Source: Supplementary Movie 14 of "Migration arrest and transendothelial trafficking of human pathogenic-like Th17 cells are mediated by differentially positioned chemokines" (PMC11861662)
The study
The authors sort CD4+ T cell subgroups from the blood of healthy donors by their surface levels of the chemokine receptors CCR6 and CCR2, perfuse them through flow chambers lined with cytokine-activated human endothelial cells, and test what individual chemokine receptors do there.

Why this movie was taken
It is the control (no inhibitor) for an experiment with BMS22, a CCR2 antagonist. CCR6-high CCR2+ T cells are perfused over a confluent monolayer of human umbilical vein endothelial cells (HUVECs) activated with TNF-α. Single panel, 20× DIC objective, no fluorescent marker; grey levels are optical relief, not a reporter. The protocol gives 4 min at low shear stress (0.75 dyne/cm2), then 16 min at 3 dyne/cm2; the frames do not mark the switch, and the flow direction is not stated. The printed clock runs from 0:00 to about 21:58; the 99 frames average about 13.5 s apart. Scale bar 50 µm.

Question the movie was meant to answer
Without the inhibitor, how do these T cells behave at the endothelial monolayer under flow, and where do they end up relative to it?

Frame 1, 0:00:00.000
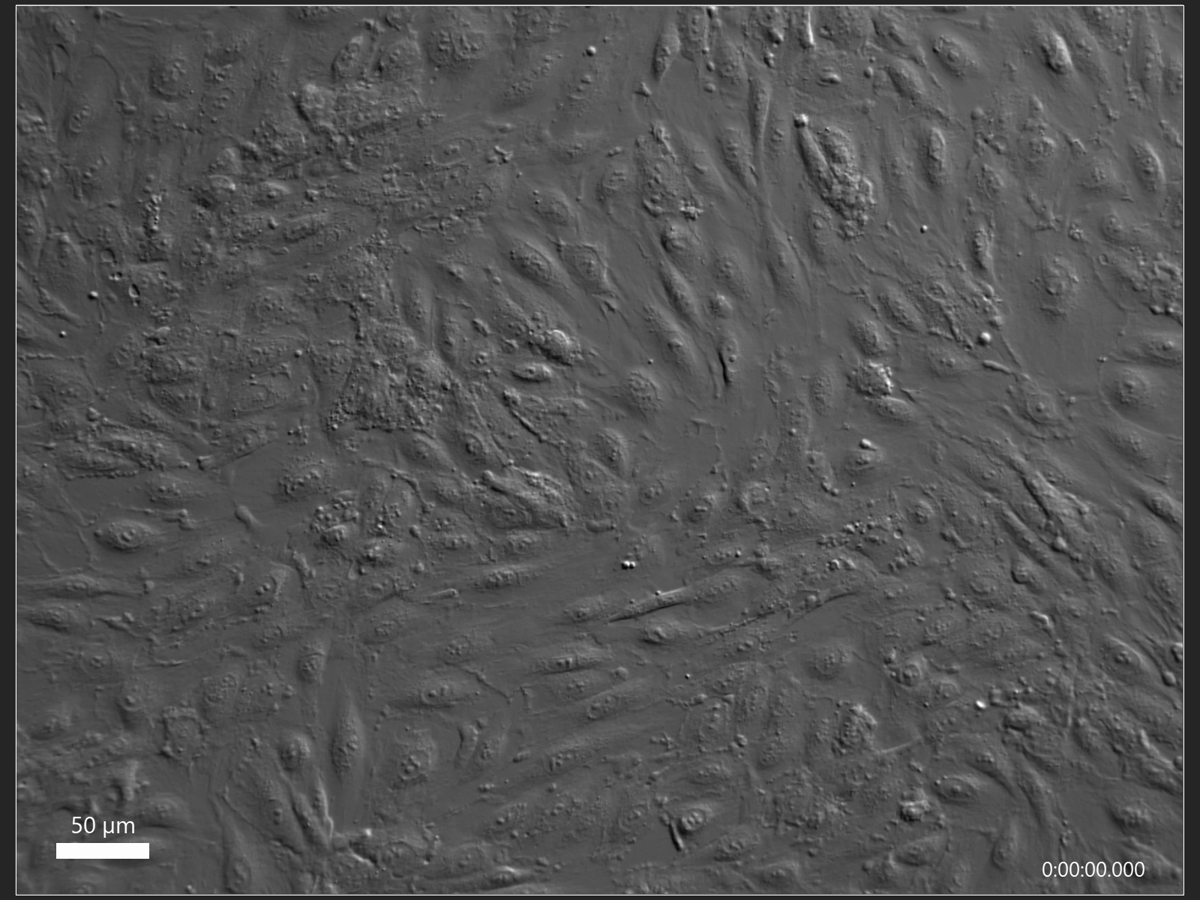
The endothelial cells form the barrier here: a HUVEC monolayer activated with TNF-α, over which CCR6-high CCR2+ T cells will be perfused. From other work, TNF-α makes endothelium display E-selectin, VCAM-1 and ICAM-1 and produce chemokines, including CCL20 (the CCR6 ligand) and CCL2 (the CCR2 ligand). Selectins, and to some extent VCAM-1, slow T cells into rolling. Chemokine signals then activate their integrins, so the cells arrest, spread, crawl and may squeeze through the endothelium. The experiment asks which of these steps needs CCR2, and this inhibitor-free run supplies the baseline. In DIC, a T cell on top of the endothelium should stand out in sharp relief, and one beneath it should look flatter.

At time zero the endothelium is essentially unoccupied. Spread cells with oval nuclei and visible nucleoli cover the field, elongated in different directions in different patches, so they show no common alignment to flow. Some are heavily granular or vesiculated, probably stressed or dying, and a narrow dark slit beside one cell may be a small gap. A few small refractile bodies sit on the layer, but I cannot identify any as an attached T cell; most are probably debris. Neither arrest nor transmigration can yet be judged.

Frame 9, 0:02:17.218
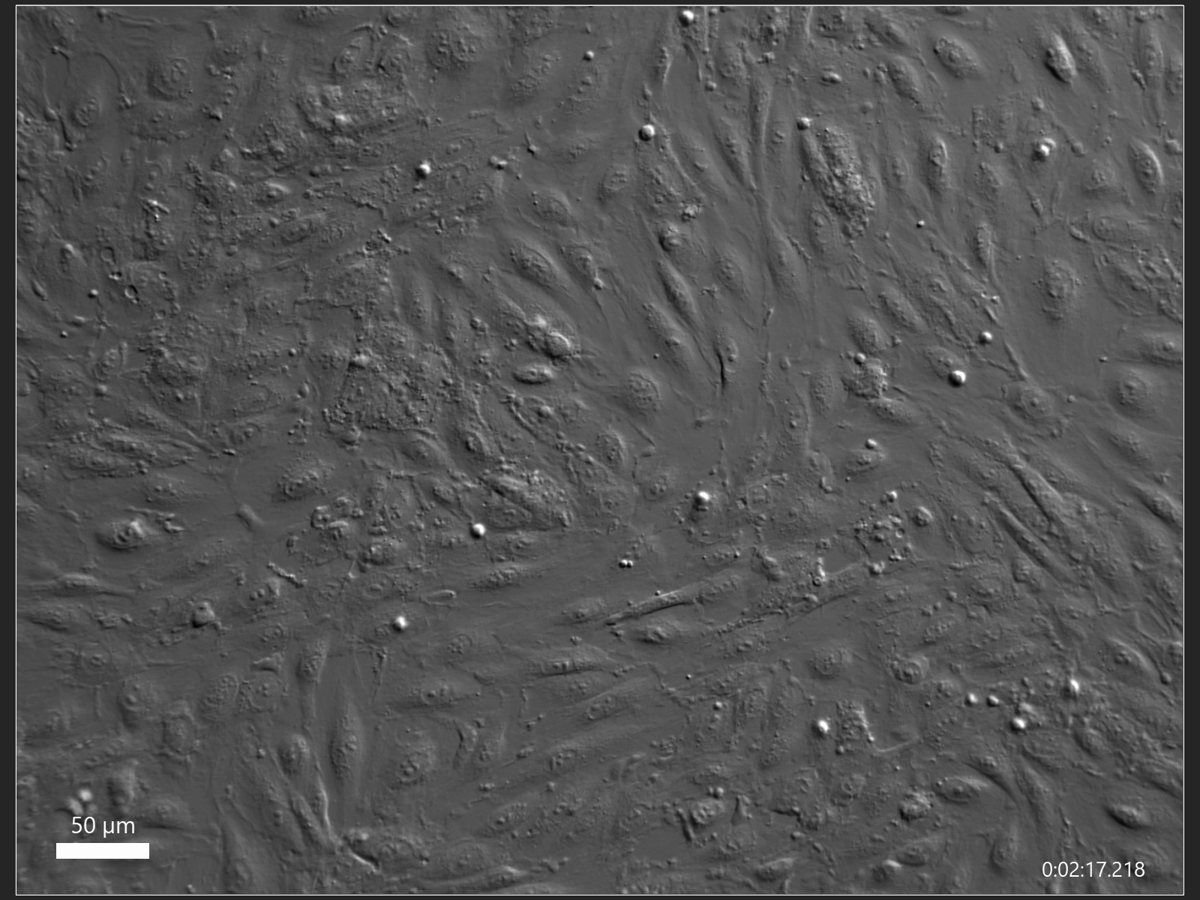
The T cells have begun to arrive, and the endothelium is capturing them singly. The first clear one appears by 0:51, and by 2:17 roughly ten round, sharply refractile bodies about 8 µm across, the size expected of lymphocytes, are scattered over different endothelial cells. Several hold their position: the first arrival, near mid-field, has stayed put for almost a minute and a half under flow. Such stability suggests firm arrest, probably through chemokine-activated integrins binding VCAM-1 and ICAM-1, but it cannot show whether CCR6, CCR2 or both supplied the signal. Frames about 17 s apart would also miss brief rolling beforehand.

Most arrested cells remain round, in high relief and so on the luminal surface. A few, such as one lying beside an endothelial nucleus, already look lower and less regular, perhaps starting to spread; this is not yet evidence of transmigration. The small bodies clustered among the later arrivals were partly there at time zero, so I exclude them. The slit beside one endothelial cell persists without obvious widening.

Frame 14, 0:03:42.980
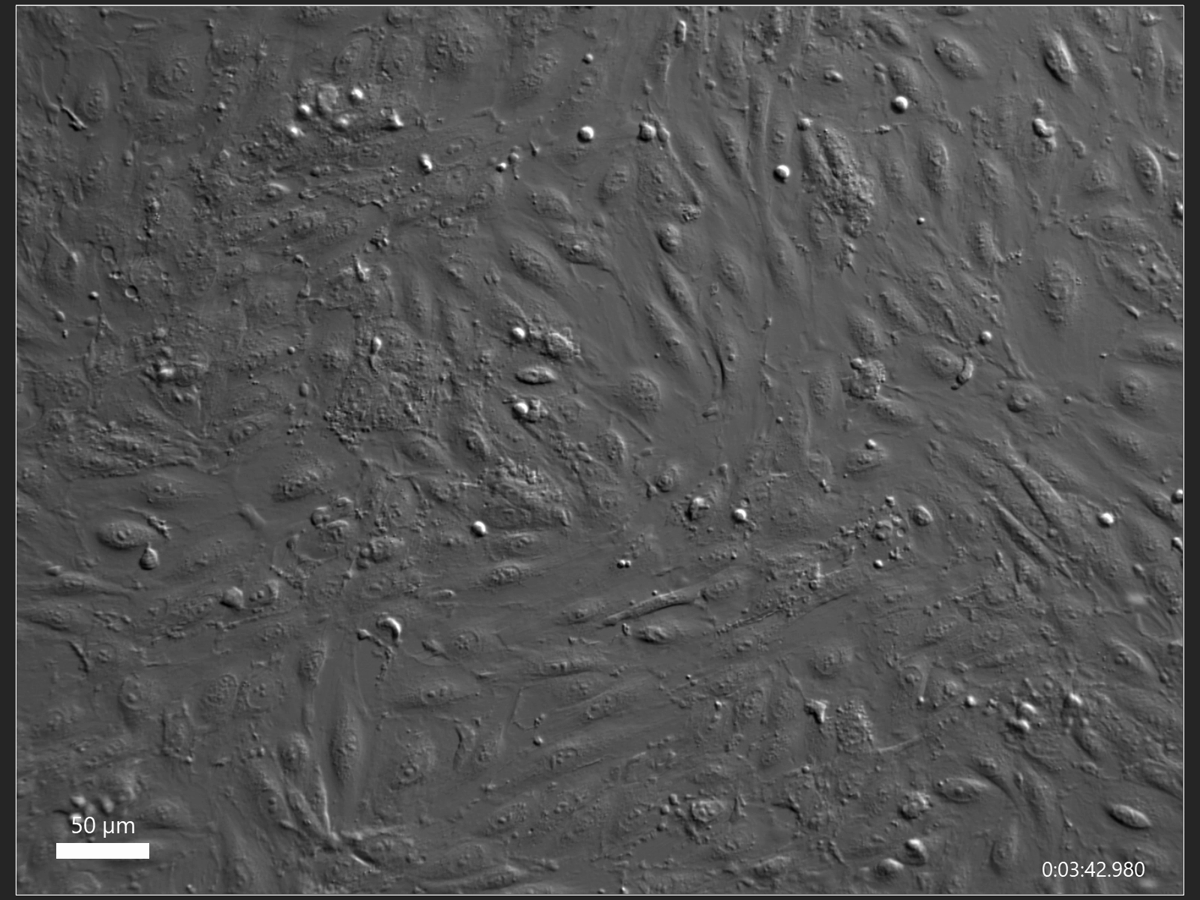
The endothelium keeps capturing T cells while several already arrested ones break their round symmetry, the usual prelude to crawling. New round cells land singly and in small groups, notably over the granular endothelial patches, where adhesion molecules or chemokine may be locally richer, or where bound T cells catch later ones. I cannot separate these.

The shape changes are quick. One T cell below mid-field is round at 2:17, irregular by 2:51 and crescent-shaped by 3:25. Another, beside an endothelial nucleus, stays round until about 3:08, then elongates within roughly half a minute. A third, on a granular endothelial cell, becomes tadpole-shaped, with a raised body and a thin, low tail. Actin-driven spreading and polarisation downstream of chemokine receptors and integrins probably underlie this, though CCR2's share cannot be read here.

Other cells, including one held since 2:17, remain round, so progression is not synchronous. The polarised cells still show raised, bright portions, suggesting they remain at least partly luminal; I see no completed transmigration.

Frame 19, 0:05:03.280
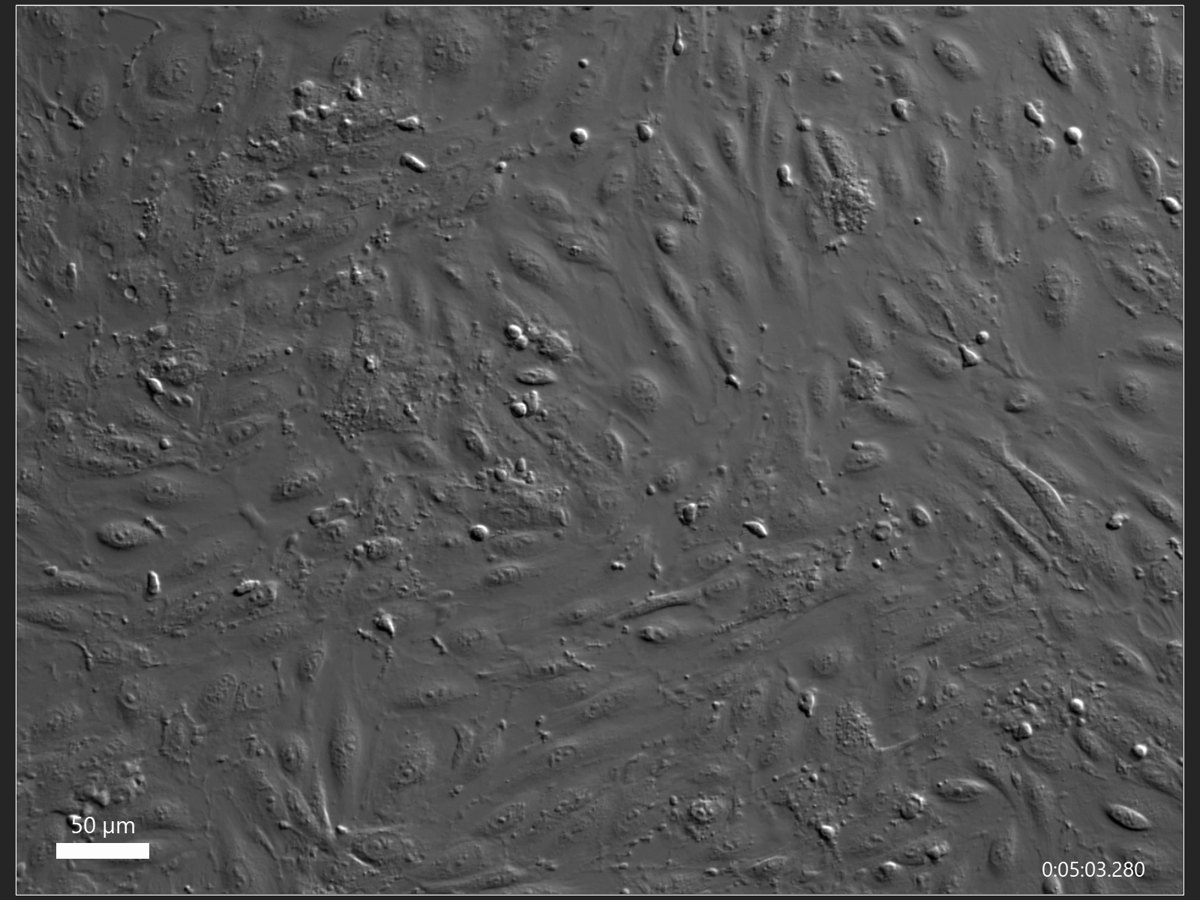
The arrested T cells are moving from adhesion into polarised crawling, now as a majority behaviour rather than in a few early responders. A cell near an endothelial nucleus at the left becomes an elongated rod and shifts about 13 µm in 80 s, roughly 10 µm/min, within the usual range for T-cell crawling. Another, round at 3:42, becomes wedge-shaped and moves nearly as far; others elongate almost in place. The displacements differ in direction, which favours active migration over passive dragging by flow. Rapid actin remodelling and integrin turnover probably drive this.

Polarity is still labile: the earlier crescent and tadpole cells have become more compact, so their first shapes were transient probing, not a committed crossing. A few cells remain round, and new ones keep arriving. The nominal shear increase may fall in this interval, yet many followed cells stay attached. Some now look lower, but spreading or brief defocus around 4:16 complicates this; I see no clear completed transmigration.

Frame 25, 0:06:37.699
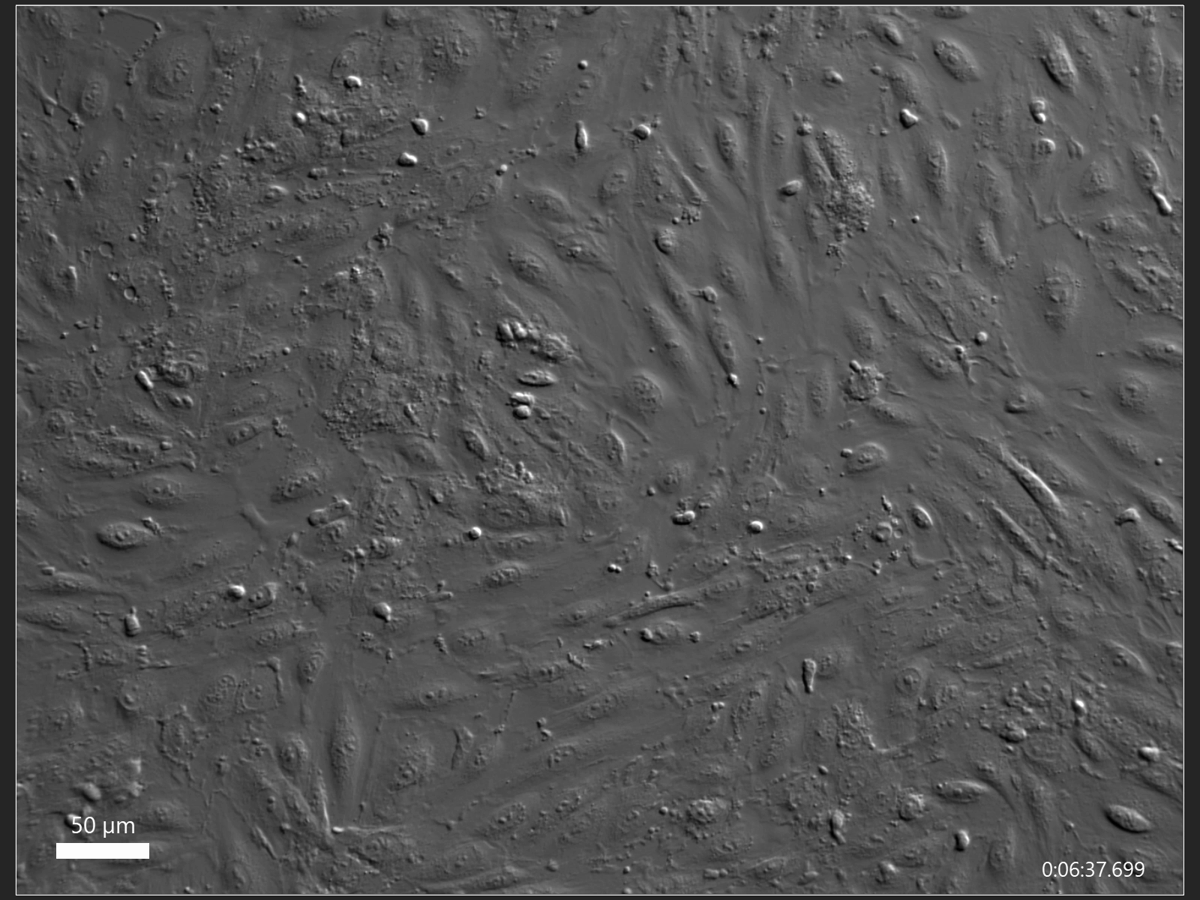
At least one T cell now appears to begin crossing the endothelium. A wedge-shaped cell, lodged where thin endothelial processes meet, stands in high relief at 5:03. Its raised body shortens after 5:34 and is only a bright knob about 5 µm across by 6:37, while a low crescent emerges beside it from about 6:06 and extends further by 6:37. A neighbouring round body, present since time zero, keeps its relief, so defocus is an unlikely explanation. The T cell is probably pushing a flat, actin-driven front beneath the endothelium while its rear remains above, but a thin lamella on the luminal surface could look similar, and the knob persists, so crossing is not complete. DIC also cannot show whether the route is through a junction.

Capture and rolling still occur beside this. A bright round cell, in view at 5:03, seems to roll along the layer: a matching body lies about 127 µm farther at 5:19 and another 46 µm on at 5:34, roughly 8 and then 3 µm/s, and is gone by 5:50. Its braking without arrest fits weak, short-lived bonds, perhaps selectin-mediated.

Elsewhere a rod-shaped cell at the left travels roughly 20 µm, a long-held round cell near the upper edge stretches into a spindle from about 5:50, and several polarised cells round up again.

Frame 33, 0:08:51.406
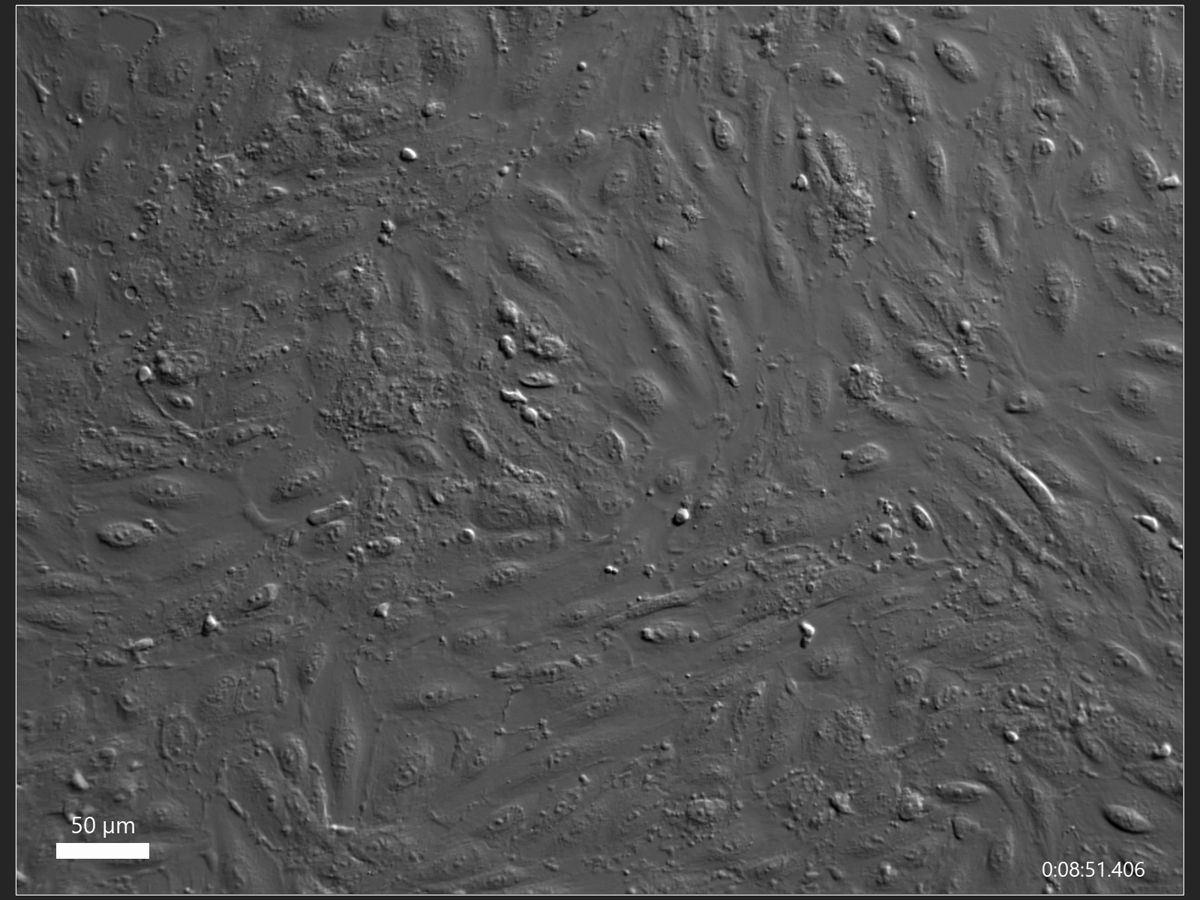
Crossing of the endothelium probably now involves several T cells, because few new ones land while bright luminal bodies become fewer and flatten where they sit. The clearest is a round T cell near the upper edge: its raised body shrinks from 7:40 to a knob by 8:15 while a low, granular body spreads beside it, and by 8:33 only the low body remains. Growth of a low body as the raised one drains argues against detachment and fits the cell pouring beneath the endothelium, although flat spreading on the luminal surface remains possible. A second, near an endothelial nucleus, sinks more slowly, down to a small bright spot by 8:51. Toward the upper right, a third loses most of its relief between 6:53 and 7:24, leaving a low, irregular shape, while the endothelial nucleus next to it keeps its outline, which argues against defocus. At the earlier crossing site the knob has shrunk further, but the low crescent is no longer distinct.

Other T cells still crawl on top: two cover about 20 µm each, roughly 10 µm/min, in different directions. Probably they are still probing for a permissive site. Some cells have disappeared without a traceable remnant, so I cannot count them as transmigrated.

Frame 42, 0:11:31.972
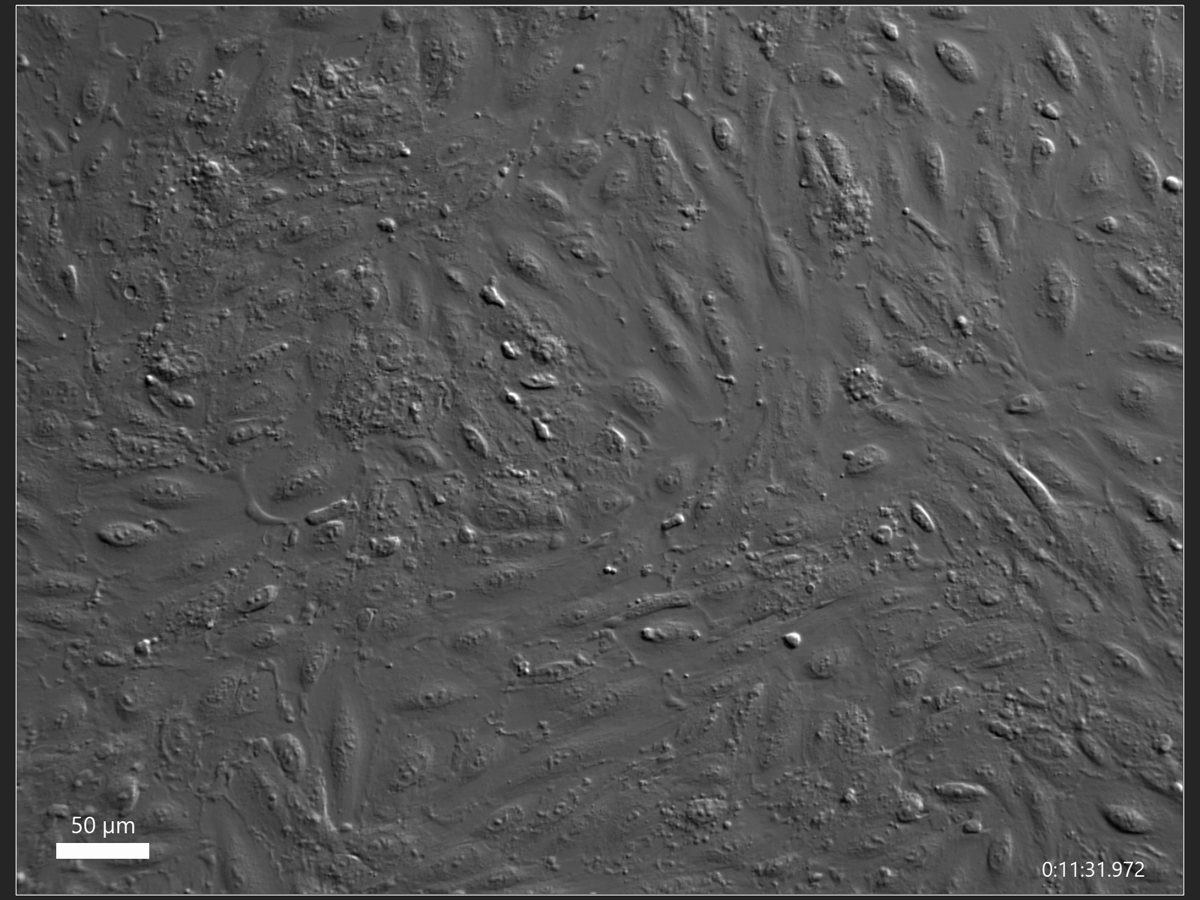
The T cell population is shifting from luminal crawling toward probable passage beneath the endothelium, still one cell at a time. The clearest case is an arrested T cell at the upper left. Its bright body shrinks stepwise from 8:51 to about 10:02, leaving a small knob in place through 11:31 and a faint low shape beside it. A body draining away around a fixed point suggests cytoplasm and nucleus squeezing through a narrow passage, leaving a trailing rear above. The T cell near the upper edge that had gone flat by 8:33 stays low and shifts gradually beside an endothelial nucleus, as expected of a cell beneath the monolayer. Neither proves completed crossing: flattening on top remains possible.

That alternative matters, because the T cell at the upper right that flattened by 7:24 regathers into an elongated, raised body by about 10:00, so loss of relief can be reversed. In the central group, one elongates and advances about 13 µm, while its neighbours keep bright relief. Below mid-field the first-arrived T cell narrows to a short rod but remains in strong relief, and a cell farther below stretches into a crescent, then rounds up by 11:14. This asynchrony probably reflects differing arrival times and local access to permissive sites. Several other bright bodies have faded or gone, but detachment cannot be excluded for them.

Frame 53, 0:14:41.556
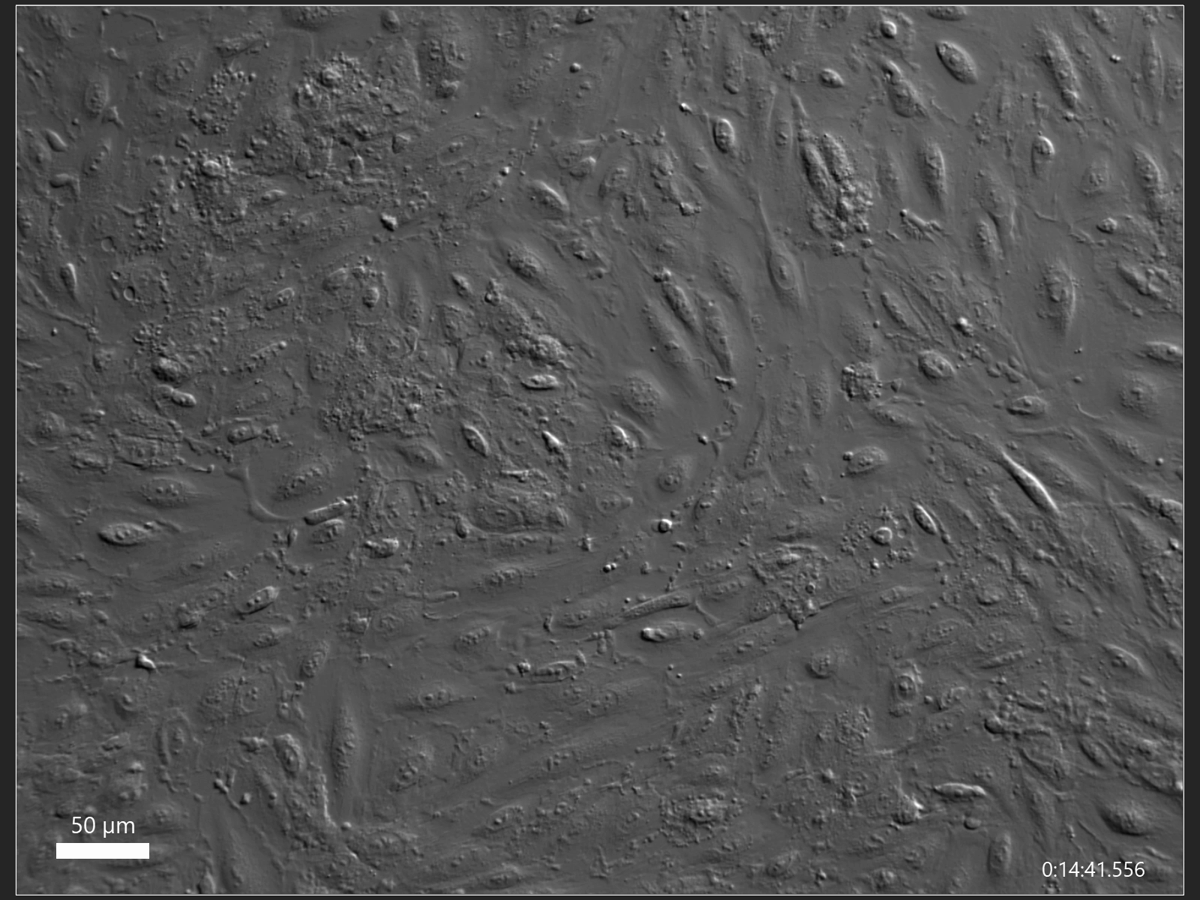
Luminal T cells are now becoming scarce in a wave of probable crossings, most clearly where the endothelium held a cluster of arrested cells near mid-field. The uppermost cell of that cluster elongates by 12:07, has shrunk to a bright knob by 12:41, and keeps only a tiny bright spot from 13:15 to the end of this interval. A neighbour at a granular endothelial cell is already a low round body by 12:07. A third, reduced to a small knob at 11:49, loses it by 12:41, leaving a thin curved edge and then a low patch. The fourth and lowest cell changes shape but keeps its bright relief throughout, so it is probably still luminal.

A round T cell further below follows later. It turns jagged by 12:41, its knob dwindles through 14:07, and by 14:41 a broad, low, pointed shape occupies the site. Rapid collapse followed by a lingering knob would fit the T cell body passing through before its tail releases, though flat spreading on top is not excluded. Nearby endothelial nuclei stay sharp, arguing against defocus.

Progress is still uneven: a short rod-shaped cell merely rounds up, remaining bright and probably luminal.

